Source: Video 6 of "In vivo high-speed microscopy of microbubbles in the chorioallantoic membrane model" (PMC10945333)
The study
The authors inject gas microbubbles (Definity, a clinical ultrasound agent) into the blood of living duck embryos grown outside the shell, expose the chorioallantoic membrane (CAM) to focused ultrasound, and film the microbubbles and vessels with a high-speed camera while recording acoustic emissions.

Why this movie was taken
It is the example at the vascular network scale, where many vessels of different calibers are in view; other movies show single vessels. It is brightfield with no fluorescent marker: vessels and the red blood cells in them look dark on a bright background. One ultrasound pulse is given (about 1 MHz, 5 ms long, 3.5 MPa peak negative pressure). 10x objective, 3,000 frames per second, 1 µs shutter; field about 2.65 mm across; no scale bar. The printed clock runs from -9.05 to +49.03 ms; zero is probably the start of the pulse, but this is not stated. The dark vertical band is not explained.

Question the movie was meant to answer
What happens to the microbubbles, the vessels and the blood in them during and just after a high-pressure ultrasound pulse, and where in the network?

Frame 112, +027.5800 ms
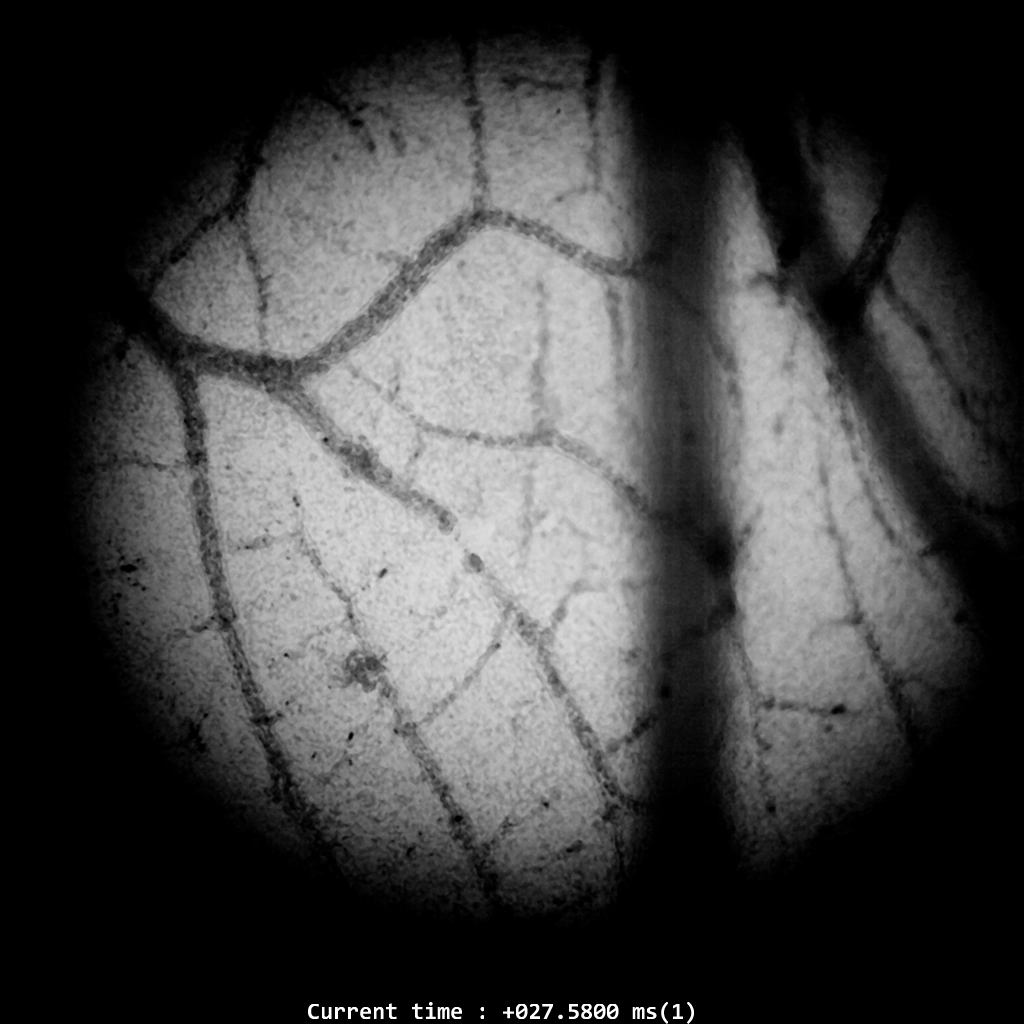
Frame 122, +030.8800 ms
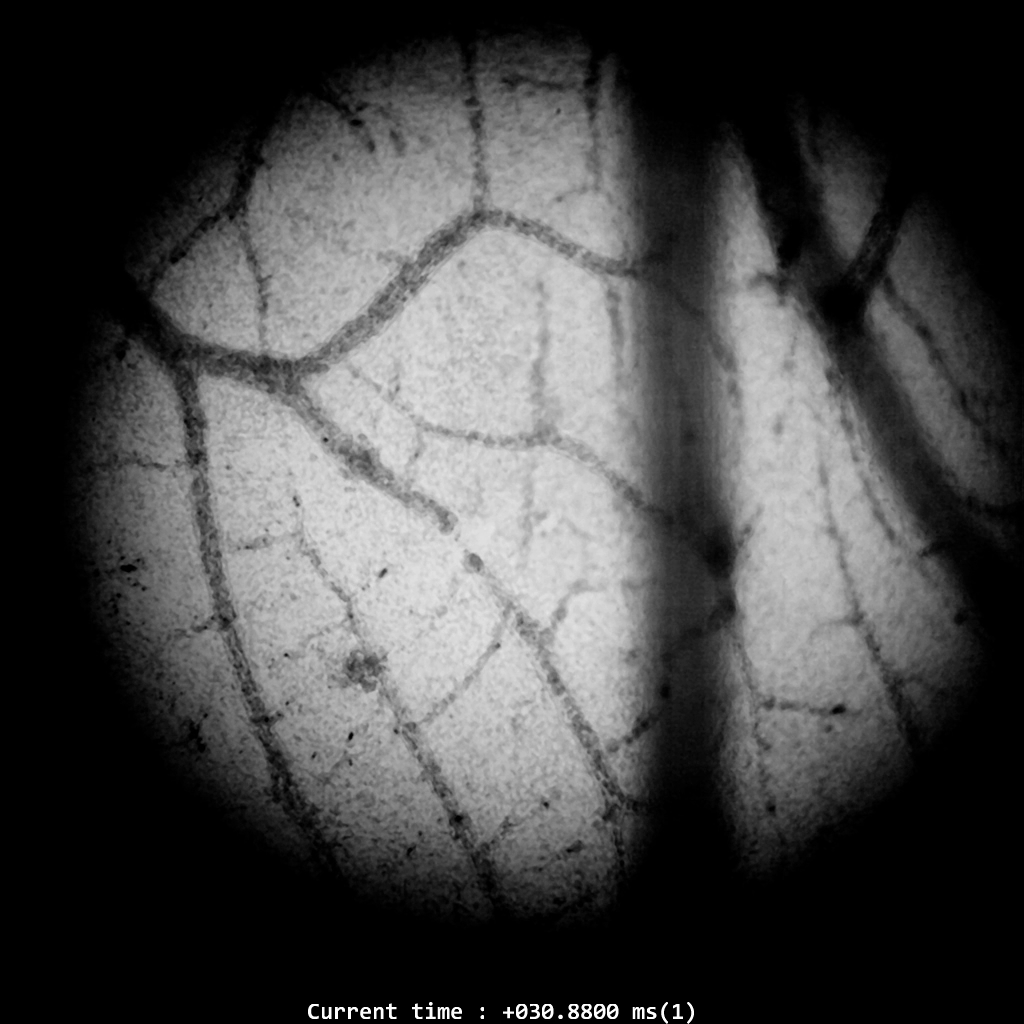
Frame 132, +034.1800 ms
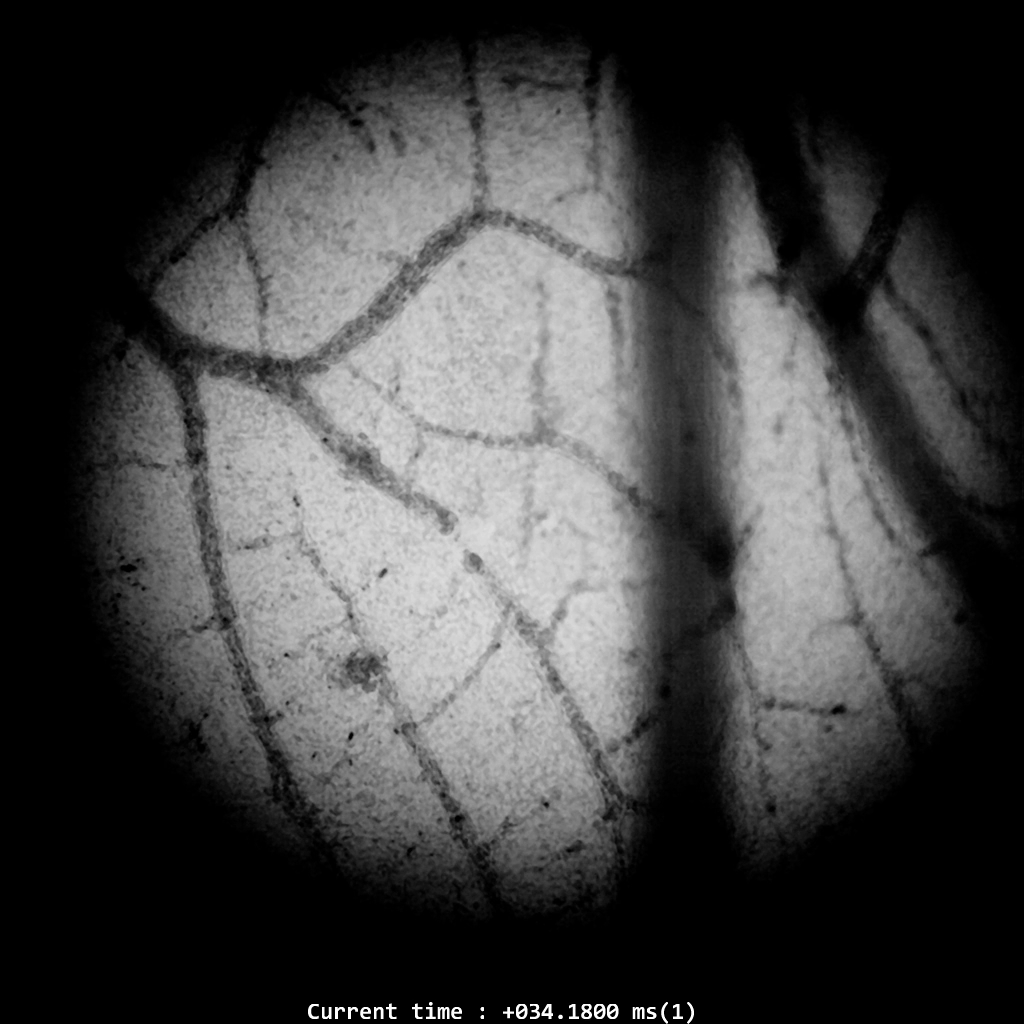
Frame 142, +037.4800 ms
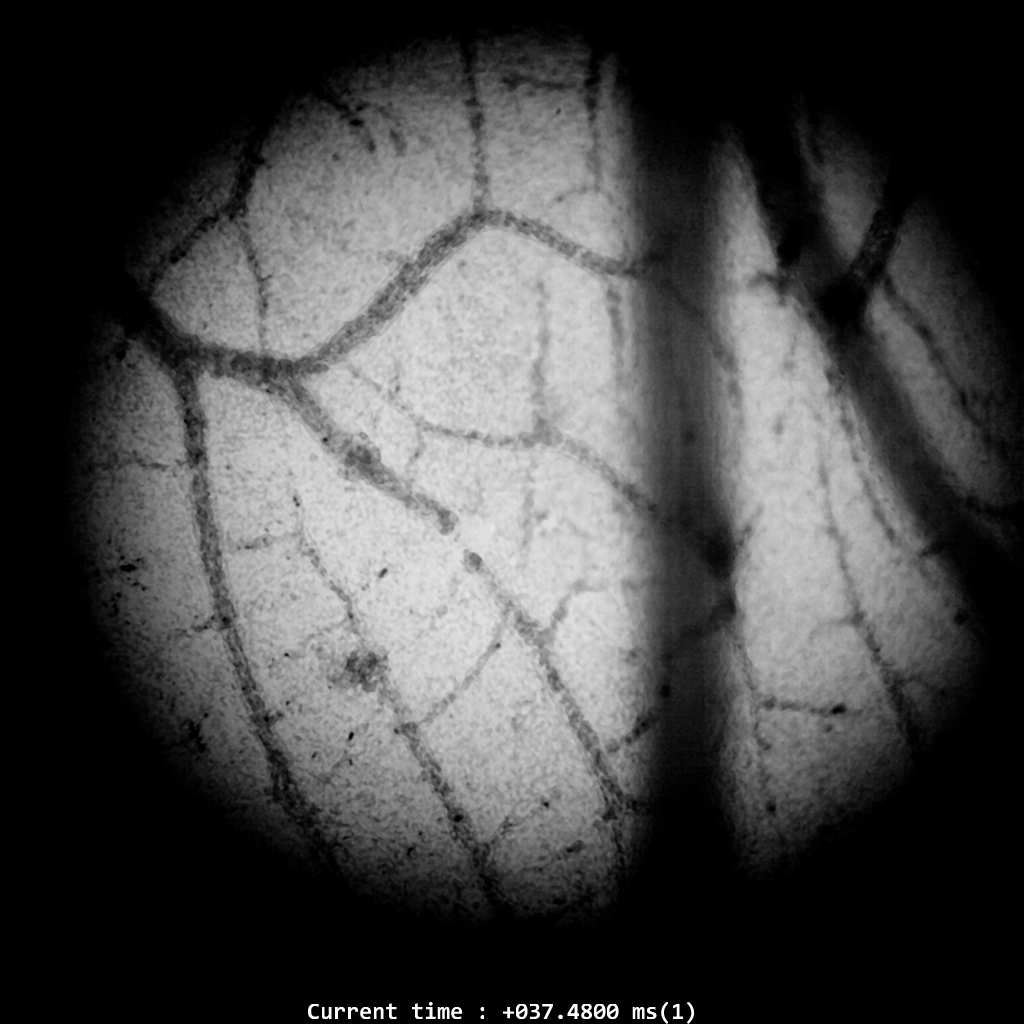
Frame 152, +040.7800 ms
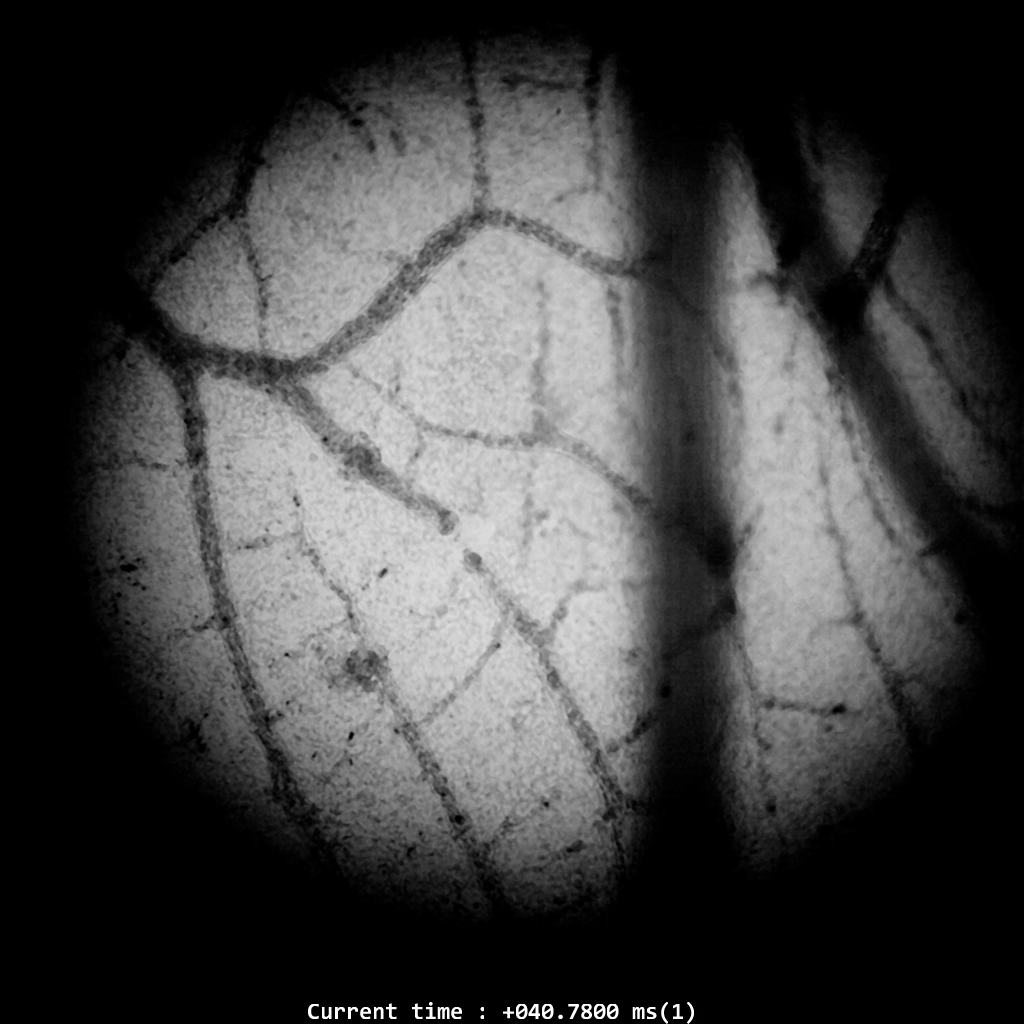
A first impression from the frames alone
A cell-free clear pool may be forming at the break, so the blunt tip could leak plasma while holding back red cells. The notes say no pool forms in the break. In the late close-ups (clearest about frames 151-177), the tissue beside the fork-side tip looks paler than the surrounding stroma, over an area wider than the old vessel, with a rounded edge and less mottling. This patch is not evident in the same place before the pulse. The notes also report red cells still creeping at about 2 mm/s toward a front that hardly advances, in a column that darkens. If packed red cells act as a filter at a small tear, plasma would escape and cells would concentrate. The same injury would then give two kinds of leak: whole blood at the swelling and plasma at the break. Blanching of the capillary sheet over the break, or a focus effect, could look the same.

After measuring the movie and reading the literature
Clear patch appears at once, not leaked slowly
At one burst vessel in a duck-embryo membrane, a pale smooth patch is real but reaches full contrast within about a millisecond of the gas bursting out and then barely changes, so it looks more like a mark left by the gas than a slowly growing pool of filtered plasma.

The decisive tests, a plasma tracer and depth imaging or histology, cannot be run on these files. What follows rests on brightfield timing at one break.

One ultrasound pulse makes gas erupt from a branch of the duck-embryo vessel network. The reader saw a pale patch beside the break late in the movie and proposed that packed red cells act as a filter, letting plasma seep into a pool.

The patch is real, at 1 of the 4 injury sites. A disc wholly outside the old vessel is 6% brighter than before the pulse, when 150 stroma discs vary by 0.6%, and its mottling has roughly halved. Flicker, drift and saturation do not explain it.

The timing is not that of a slow pool. The disc is under the gas in frame 26, almost free of it in frame 27 and at 1.062 in frame 28, and stays near there for 49 ms. No significant brightness growth follows; an artificial 6% ramp would have been seen, a change of a percent would not. The bright area is 388 px at first, 353 in mid-movie and 405 at the end, a weak drift. At frame 28 the blunt packed tip does not exist.

The column gives no clear sign of filtering. From frames 112-130 to 165-177 tip absorbance and estimated volume both rise about 30%, although mean absorbance per pixel rises 13% and cells slow toward the tip. Crude budgets balance without plasma loss, but a small loss is not excluded.

The patch resembles a mark of the gas path. Stroma north of the break stays displaced, and old texture matches poorly inside the patch. Its brightness equals that of the palest stroma around it. Against this, one intended control also moved and the texture match partly recovers at an offset. Torn, pushed-aside or emptied tissue, or fluid thrown out in the first frame, cannot be separated.

One measured site in Video 15 shows a 10% pale region that soon fills with blood. Videos 2 and 4, where gas also left, show no clear analogue; nor does Video 3.

Fig. 2F follows this field to 100 ms and marks wall damage and then red-cell leakage at this break, with the patch visible but unlabelled. Bubble tunnelling in gels and focal dextran leak are known.

Verdict: a true but early, nearly static patch; the plasma-filter reading is not supported. What remains is one lasting clear mark at one site, cause untested.

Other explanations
1. Plasma filtered by packed cells and accumulating over frames 112-177 (about 5%). For: cell-free patch; tip denser than pre-pulse (0.0088 against 0.0061); mean tip absorbance still rises 13%; cell speed falls toward the tip (0.167 to 0.042 px/frame), as compaction, widening or leakage would give. Against: full contrast at frame 28, when the front is at arc 88, not 120, and no blunt packed tip exists; no detectable growth; absorbance per volume flat. Rough budgets (my arithmetic from checks, circular section assumed): cell inflow 0.4-0.5 against accumulation 0.4-0.55 units/frame; volume inflow about 3,700 against growth about 3,500 px3 over 50 frames. These are too coarse to exclude a small loss, and a small leak need not brighten the tissue.
2. Sudden fluid entry: plasma or blood-free fluid thrown out with the gas in the first frame (about 10% as main cause). Same timing as damage; untestable here.
3. Capillary blanching without any tear: included in the broad class above, perhaps a quarter of it. Right brightness; lasting stromal displacement argues against it as the only change.
4. Focus, flicker or drift (about 3%). Against: local z 9-16 with ring normalisation. Pulse-time blur does not explain frames 45-177.
5. Old emptied lumen only (about 2%). Disc does not touch the vessel mask, though it explains the adjacent red streak in the ratio map.

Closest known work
Nearest: PMC10945333 (source, opened): same site, gas exit, wall damage and RBC leakage; does not describe the pale patch.
PMC7605868 (opened): single bubbles reversibly deform wall-less gel at 0.6-1 MPa; it cites Caskey 2009 (agarose, above 1.2 MPa, lasting structural change) and Acconcia 2013 (fibrin clots) for tunnelling. Same idea of a gas-made defect; differs in being gel and driven by radiation force. Caskey and Acconcia were not opened.
PMC9800738 (opened): 2 MDa dextran leaks focally from tumour microvessels during sonication at 1-3 MPa, so plasma-tracer leak at bubble sites is known; does not separate filtered plasma from whole blood at one break.
PMC4159109 (not opened): vessel rupture by HIFU ex vivo.
Left as new: only the description and timing of one lasting pale patch beside one break.

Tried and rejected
Late growth in brightness: none detected, although an injected +6% ramp was; area gives a weak +15% from its mid-movie low, unresolved. Progressive concentration at the tip: absorbance per volume flat, mean absorbance per pixel +13%. Focus, drift, saturation and flicker: rejected as causes. The first global-median ratio map made the whole stroma look 2-3% brighter; replaced by ring normalisation. A pale spot at the left edge of Video 2 could not be told from texture changes elsewhere. Cloud bounding boxes in a check included other dark objects; only disc coverage is used. Only one site in Video 15 was measured. Searches found no report of a clear pool at a bubble-ruptured vessel. Not possible here: plasma tracer, depth imaging, histology.

